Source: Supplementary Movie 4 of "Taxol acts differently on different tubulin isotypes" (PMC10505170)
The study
The authors build microtubules in vitro from purified tubulins of defined isotype and test how taxol affects their stability and their gliding over kinesin.

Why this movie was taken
It belongs to the gliding assays of segmented microtubules. No cells are present. Full-length Drosophila kinesin-1 coats the glass and moves fluorescent microtubules along it. Human α1β3 (green) and zebrafish α1β4 (magenta) microtubules, each carrying 5% fluorescent porcine brain tubulin as a tracer, were assembled in taxol (10 µM) and mixed overnight so that some joined end to end; unjoined ones may also be present. Left panel: 2 mM ATP. Right panel: 2 mM ATP plus 2 mM ADP. The panels are separate fields. Epifluorescence, room temperature. The printed clock runs from 00:00 to 04:50 (read as min:s), about 6 s per frame. Scale bar 20 µm.

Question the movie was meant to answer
How do microtubules made of two joined isotype segments move and what paths do they follow on a kinesin surface, and does adding ADP make any difference?

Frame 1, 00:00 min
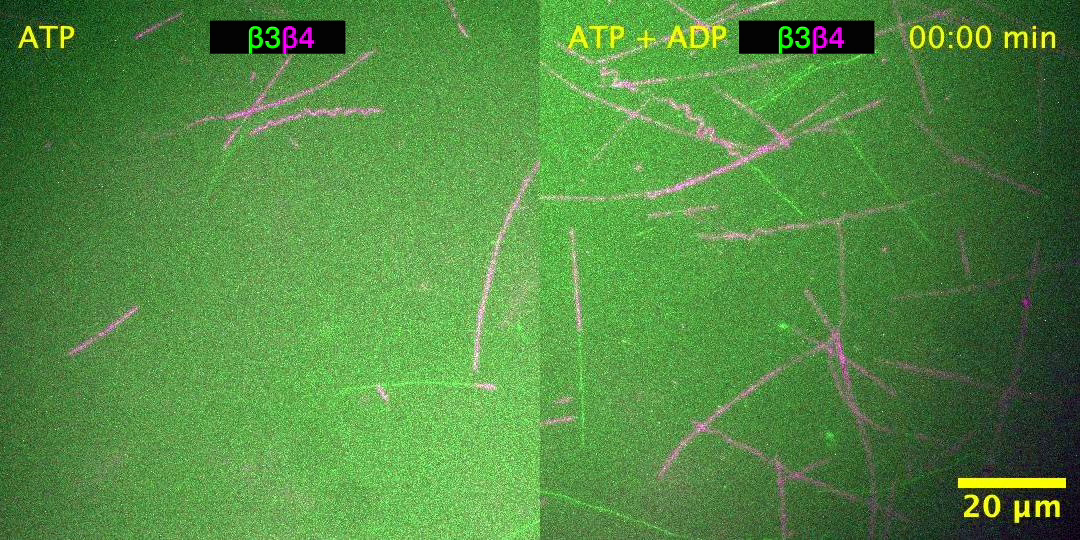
Kinesin-1 motors fixed to the glass hydrolyse ATP and step toward microtubule plus ends, so each microtubule should glide with its minus end leading. The tracks are taxol-assembled α1β3 and α1β4 polymers, some annealed end to end. Such a join forces two lattices, perhaps differing in structure or stiffness, to be driven as one filament by many motors. ADP competes with ATP for the motor's nucleotide site and leaves the head weakly bound, so adding it would be expected to slow gliding and might change how firmly segments are held.

Candidate joined filaments are present in both conditions: with ATP, a long β3 stretch ends in a short β4 piece, and with ATP plus ADP a straight β4 segment continues in line as β3. Many filaments show only β4. Most are straight or gently curved, but some β4 stretches are wavy, and one with ADP is tightly zigzagged, apparently leading into a straight β3 segment beyond a crossing microtubule. That shape could come from a helically distorted lattice or from buckling as motors push against a pinned region; a still cannot separate these. Nor can it show polarity or speed. The denser ADP field says little about binding, since the fields are separate.

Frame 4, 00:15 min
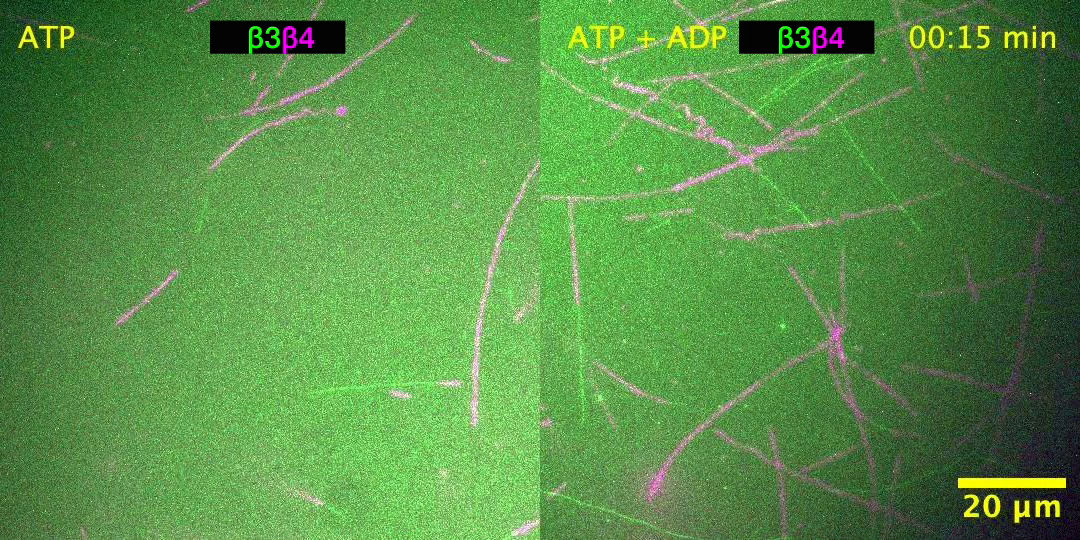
Kinesin now drives gliding in both conditions, and ADP appears to slow it. With ATP, the long β4 microtubule and the isolated β4 filament each advance about 10 µm in 15 s, roughly 0.7 µm/s. With ADP, several straight β4 filaments cover only about 5 µm, fitting competition for the motor's nucleotide site.

Two candidate joins hold as their segments travel together. With ATP, β3 leads and the short β4 piece trails, covering about 6–7 µm; with ADP, β4 leads at the slower rate. Since minus ends should lead, joining apparently occurs in either order.

The wavy β4 filament with ATP straightens along its advancing part while its rear gathers into a bright knot, probably a loosely held coiled end. The zigzag with ADP persists, and the β3 segment ahead creeps only about 2 µm, perhaps because the distorted lattice drags or follows a longer path. A short β4 piece swivels as it moves, suggesting few motors hold it.

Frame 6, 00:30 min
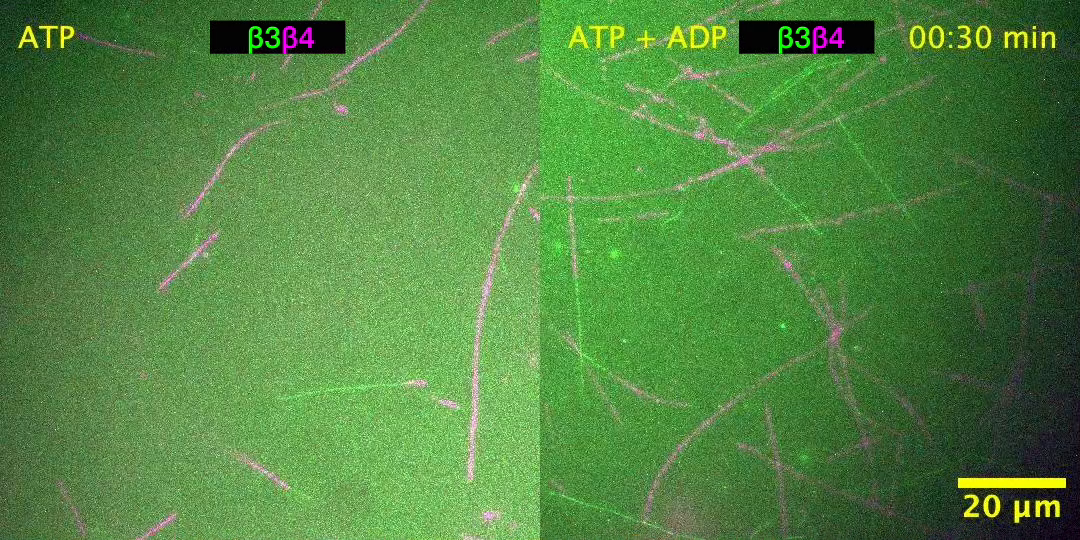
Kinesin keeps both fields gliding steadily, and the ADP field still runs at about half speed. The long ATP-driven β4 filament advances another 10 µm in 15 s, while straight filaments with ADP, including the β4-led join, cover about 5 µm. With ATP, the β3-led join covers only 5–6 µm, as a short β4 piece passes it going the other way. Opposite directions on one motor bed show that each lattice's polarity sets its course. Another likely join now travels with β4 ahead of a short β3 tail, so both orders occur with ATP too.

The curved β4 filament pulls clear of the bright knot, which stays put. A faint β4 strand still bridged the two at 00:15 and is gone by 00:20, so the knot is probably the filament's own coiled rear, broken off while motors held it.

With ADP, the zigzag β4 moves on with its β3 leader, which gains only about 2–3 µm. Because the zigzag travels rather than staying at one spot, simple pinning at the crossing is less likely; lattice distortion or buckling behind a slow leader remains possible.

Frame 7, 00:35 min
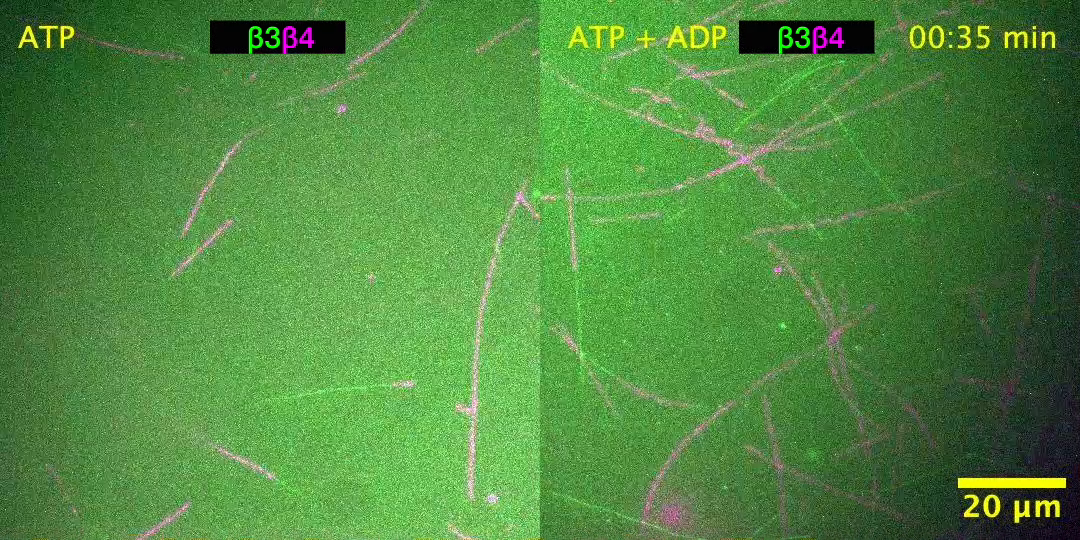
Kinesin keeps both fields gliding, with no clear change in the slowing seen with ADP. With ATP, the long β4 filament and the curved one each advance about 3.5 µm in this 5–6 s step, while straight β4-led filaments with ADP gain only about 2 µm. Both ATP joins stay intact: the β3-led one covers about 2–2.5 µm, and the β4-led one closer to 4 µm with its short β3 tail following. One example of each cannot show whether the leading isotype sets the speed.

Two β4 filaments now run into the side of the long ATP-driven one, a short piece near its front and another near its rear. The long filament neither stops nor visibly bends, so these contacts offer little resistance at this moment; whether the others cross or are deflected is not yet visible.

With ADP, the zigzag persists, and its β3 front, passing a crossing β4 filament, gains about 1 µm, so the slow forward creep continues.

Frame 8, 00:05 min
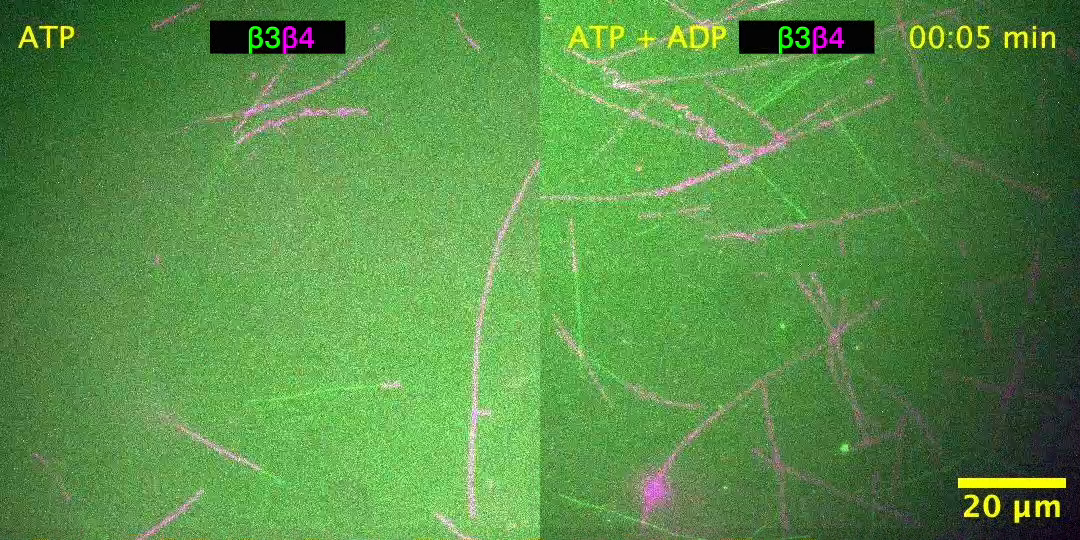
Kinesin has not thrown its filaments into reverse. The clock reads 00:05 after 00:35, and this frame appears to combine two moments. Around the clock, the ATP-driven wavy β4 filament is unstraightened without its knot, and the zigzag with ADP is pronounced again: the starting state, not re-formed coils. These positions should not be used for speed.

The rest fits one step beyond 00:35. With ATP, the long β4 filament's front gains about 3.5 µm, the β3-led join about 2.5 µm and the β4-led join 3–4 µm, both staying joined. The short β4 piece that met the long filament's side now lies just beyond it on nearly the same heading, about 3.5 µm on. It apparently crossed undeflected; flexible kinesin tails probably let motors carry one filament past another. With ADP, several β4 filaments there shift only 2–3 µm, consistent with continued slowing.

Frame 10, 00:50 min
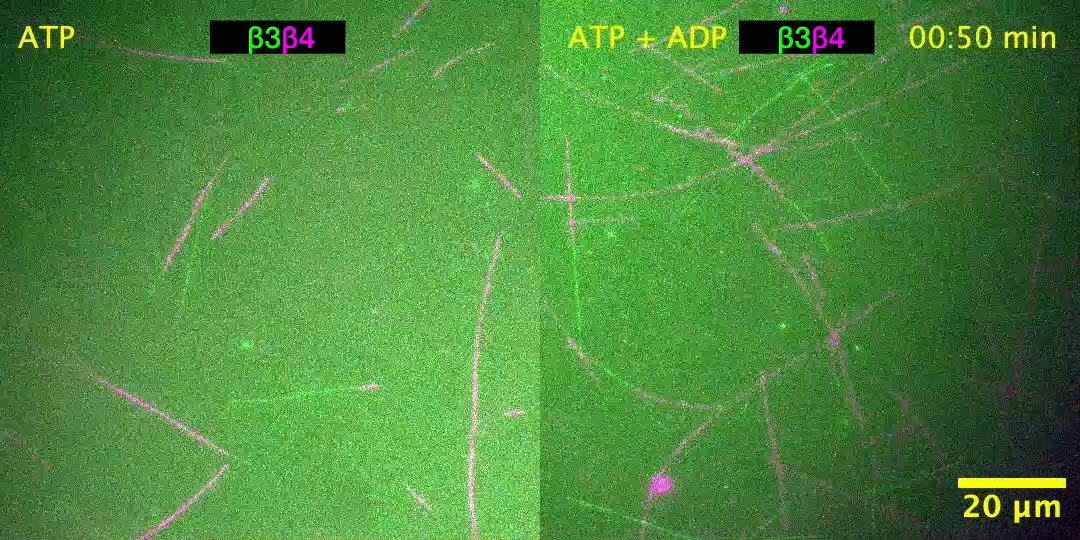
Kinesin keeps both fields gliding, still slower with ADP. Over the last 5–6 s, the long ATP-driven β4 filament gained about 3 µm, while a β4-led join with ADP gained about 2 µm, its long β3 tail following. That join lies straight across another β4 filament, so the crossing does not visibly deflect it.

With ATP, the short β4 piece is well clear of the long filament on its original heading, confirming that it crossed. The curved β4 filament that left its knot behind now shows a faint β3 segment about 5 µm long ahead of it, so it is probably a β3-led join. It has slowed to about 0.5 µm/s since 00:35, from nearly 0.7 µm/s. Slow β3 ahead of fast β4 would explain its early waviness, though its earlier pace leaves open whether β3 was leading then. An all-β4 filament passes it the other way at over 3 µm a step; the β3 near that filament's rear is a separate filament going the opposite way.

With ADP, the zigzag filament's β4 now apparently extends straight beyond the crossing, while its irregular part remains behind. This weakens my fixed lattice distortion idea and makes local resistance at the crossing plausible again: β4 may buckle behind a slow β3 leader or the crossing, then straighten as it passes.

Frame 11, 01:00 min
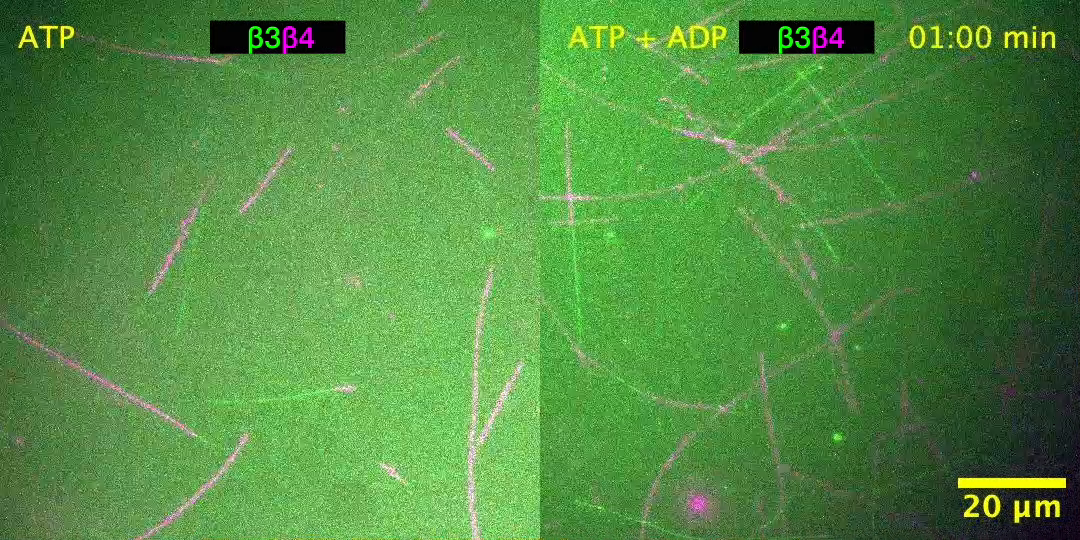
Kinesin goes on driving both fields, still more slowly with ADP: over 10 s most β4-led or all-β4 filaments with ATP cover 6–7 µm, against roughly 2.5–4 µm with ADP. With ATP, the long β3-led join stays behind at about 4–4.5 µm while a β4-led join covers about 7 µm. This again suggests that a β3 leader slows the whole filament, though length and motor attachment could contribute.

The "V" of β4 was two filaments whose ends met by chance; one has glided away and the other turns slightly as it advances past that spot. A β4 filament about 17 µm long appears beside the long one. No neighbour could have carried it there at gliding speed, so it probably landed from solution.

With ADP, a β4 piece crosses the vertical join without deflecting it. The zigzag filament's β4 looks kinked again beyond the crossing, so my straightening idea weakens; buckling behind the slow β3 leader, or lattice distortion, fits better.

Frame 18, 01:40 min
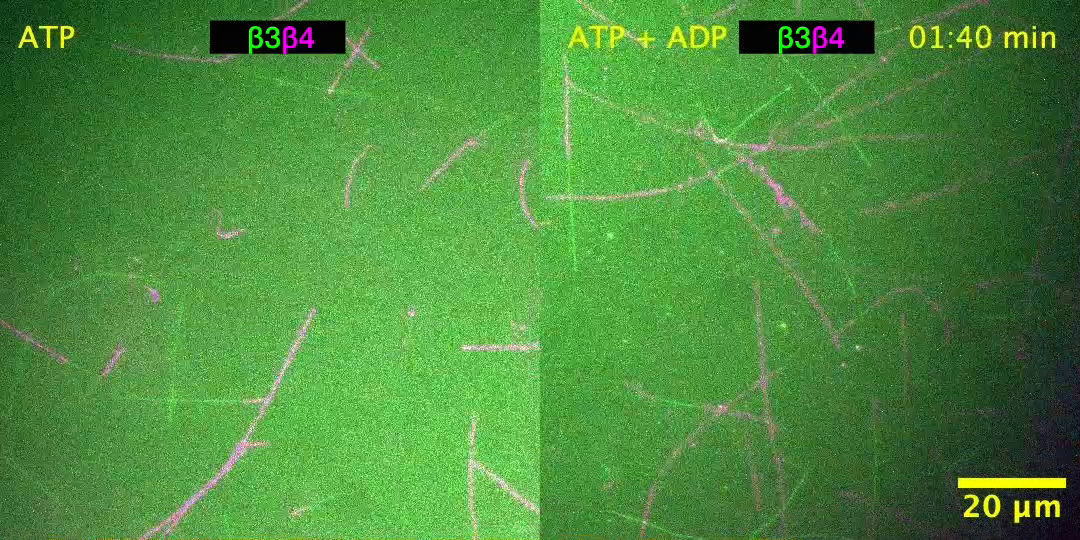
Kinesin keeps gliding every filament, and over this longer stretch the leading lattice again tracks with speed. With ATP, β4 filaments cover about 26–28 µm in 40 s (0.65–0.7 µm/s), but two β3-led filaments only about 16–17 µm. With ADP, a β4-led join gains about 12 µm, while the β3 leader of the zigzag gains about 7 µm. So β3-led filaments appear slower in both conditions, on top of the ADP effect.

With ATP, the curved filament's β4 collapses behind its short β3 leader. By 01:05 its rear winds into a stationary ring about 3 µm across, drawing in a faint tail, while the front section glides on alone. That section's rear gathers into a second knot by 01:20 and is left behind by 01:30, so only 6–7 µm of the original 25 µm of β4 still follows the leader. The ring opens into a hook and glides away. Fast β4 pushing up behind slow β3 would probably buckle, coil and break like this.

With ADP, one curved filament shows a probable β4–β3–β4 order, travelling intact. A lone β3 filament reaching the β4 near the crossing turns through roughly a right angle and glides off along a new line. Zigzag kinks remain on both sides of the crossing; where they look thickest, a short oncoming β4 filament has reached them, so overlap may exaggerate the distortion.

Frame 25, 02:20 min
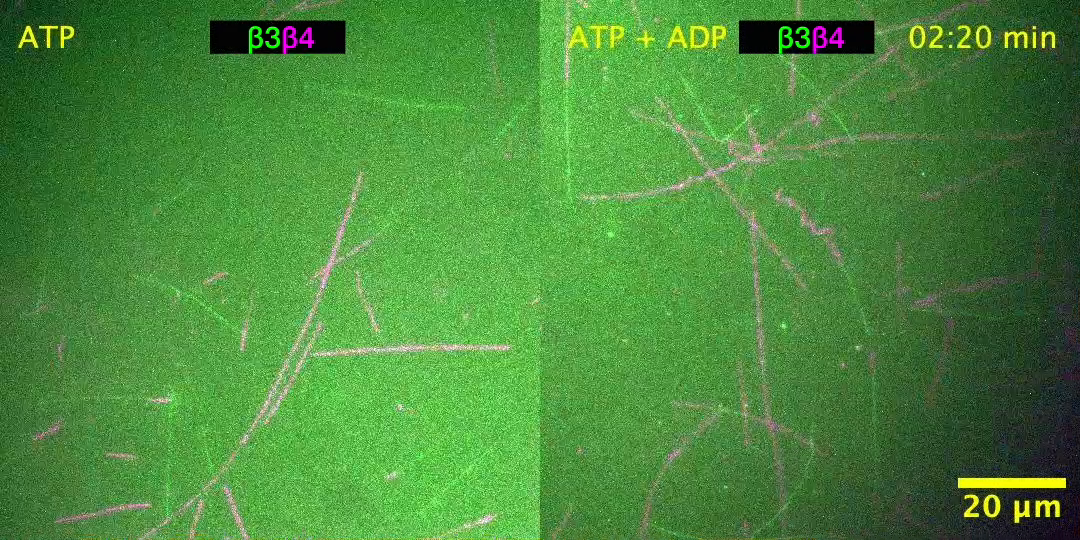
Kinesin continues to drive β3 lattice more slowly than β4, even where the two are not joined. With ATP, two apparently all-β3 filaments glide about 15–18 µm in 40 s, matching the β3-led join (about 17 µm), whereas all-β4 and β4-led filaments cover 26–28 µm. With ADP, the zigzag's β3 leader gains about 7–8 µm against 12–14 µm for β4 or β4-led filaments. The lattice itself therefore probably sets speed, by changing how fast kinesin works on it; ADP slows both.

The zigzag β4 now trails its β3 leader clear of the crossing, still kinked, so the crossing is not needed to maintain its shape. Faster β4 probably pushes against slower β3 and buckles, while β4-led joins stay straight under tension. A gap now separates it from the kinked β4 left at the crossing, either a broken-off rear or another filament. Ahead, a β4-led filament with a long β3 body approaches the leader's tip head-on.

With ATP, the coiled β4 pieces shed earlier straighten and glide away, so coiling was reversible. A β4-led join crosses the long filament undeflected.

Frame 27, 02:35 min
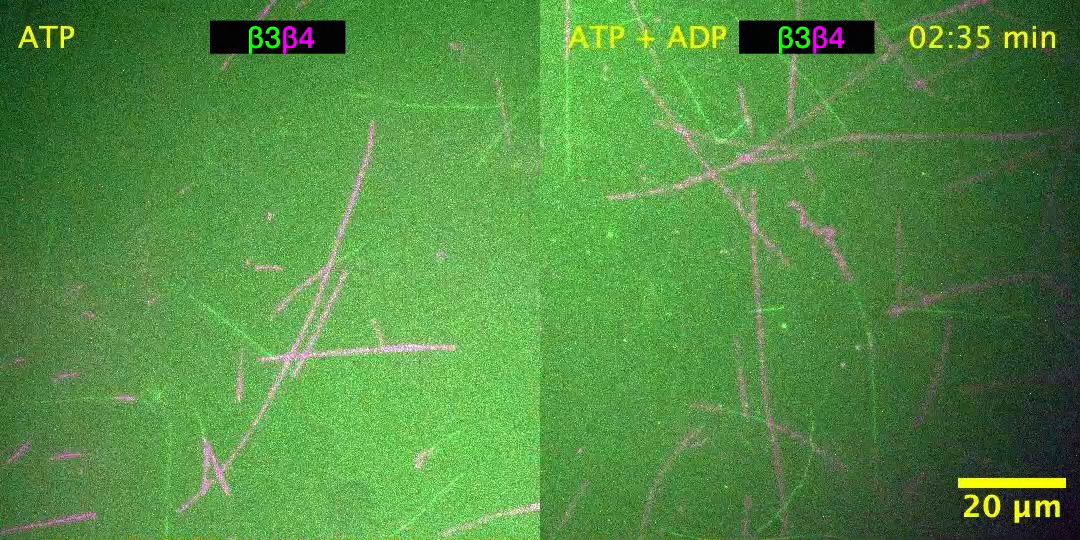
Kinesin keeps both fields gliding at their earlier rates, but one encounter now ends in probable guiding rather than crossing. With ATP, an 11 µm β4 piece reaches the side of the horizontal β4 filament, and only its rear stays visible while a stretch of that filament brightens by about the missing length. Motors pulling its flexible tip probably turned it alongside, moving oppositely to its neighbour. Crossing is therefore not the only outcome: the long horizontal filament cuts through the paired filaments undeflected, covering about 10 µm in 15 s against 6–7 µm for all-β3.

With ADP, a join with a long β4 front pulls its long β3 tail forward about 5 µm, matching β4-only filaments, while the zigzag behind its β3 leader gains only about 3 µm and stays kinked. This supports the idea that a β4 leader pulls β3 taut, whereas a β3 leader holds β4 back and it buckles. The oncoming join has now met that leader tip to tip and slides back along its line. Its β4 front is short, and it gains only about 3 µm, so the length of each segment probably matters as well as the order. A short β3 piece newly seen nearby probably landed from solution.

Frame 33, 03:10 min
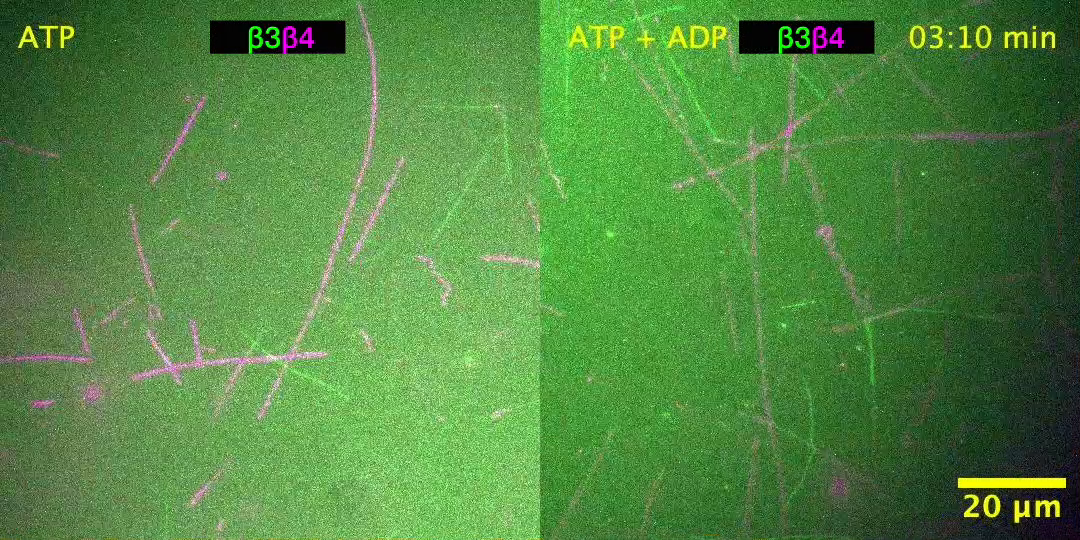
Kinesin now guides one filament along another to the end. With ATP, the β4 piece that had merged with the horizontal filament emerges at its rear by 02:45, swings outward and glides off bent. This supports antiparallel guiding, with no lasting attachment. Steering is not peculiar to β4: an all-β3 filament turns sharply where its tip met crossing filaments, and its length feeds round that fixed corner without buckling. Other β4 pieces reach the horizontal filament and cross it.

The speed ranking holds over 35 s. With ATP, β4 filaments cover 22–24 µm but an all-β3 filament about 16 µm. With ADP, β4-only filaments gain roughly 12 µm, while the zigzag's junction gains about 6–7 µm.

With ADP, the zigzag's hooked rear becomes a bright knot, while the β4 nearer the junction looks straighter, so its shape is not a fixed property of the lattice. Compression behind the slow β3 leader still fits. The separate β4 behind, still about 4 µm away at 02:50 and moving at free β4 speed, has now caught up, so the knot is partly a follower overlapping it. The β3 front cannot be separated from the oncoming filament lying on the same line.

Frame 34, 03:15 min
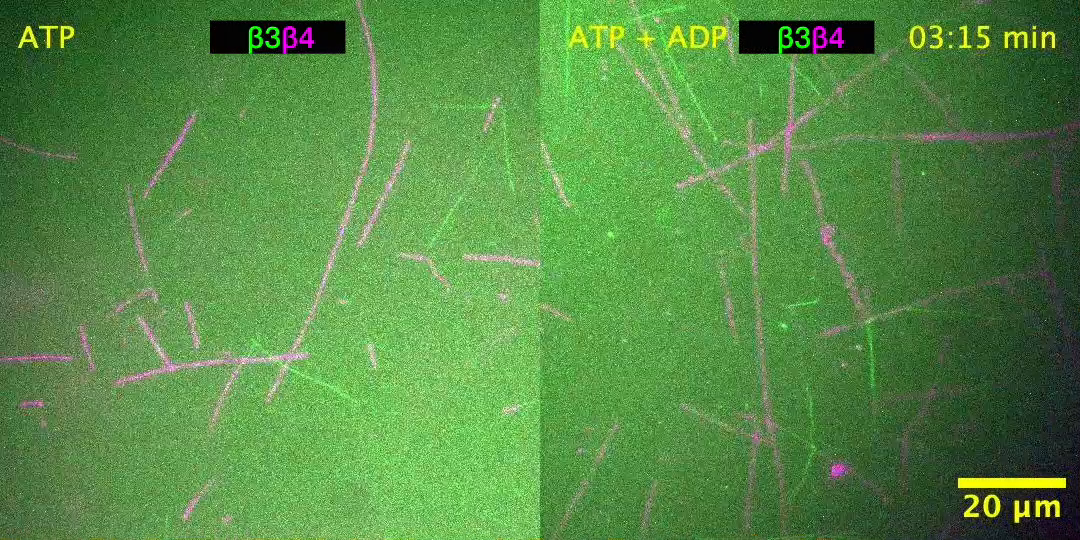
Faster β4 keeps crowding up behind the slow β3 leader, but part of it is a second filament. With ADP, the follower that closed the gap moves its rear up about 2–3 µm in 5–6 s, while the knot where it meets the zigzag advances 1 µm at most and lengthens toward the junction. Kinesin driving a free β4 filament into slower β4 held behind β3 would produce this crowding, so the shortening overstates how far the zigzag itself is compressed. The β4 ahead of the knot remains kinked, so the earlier straightening near the junction was partial at best, and it has now reached another crossing filament. The strong β3 signal beyond that point is the leader doubled by the oncoming filament's β3 body.

With ATP, all-β4 filaments cover 3–3.5 µm against roughly 1.5–2 µm for β3. A bent β4 piece advances with its rear following the curve its front made, as if motors along its length hold it to that path. One short β4 piece clears the horizontal filament undeflected. Another, about 6 µm long, appears beside the β3 filaments, probably landing from solution.

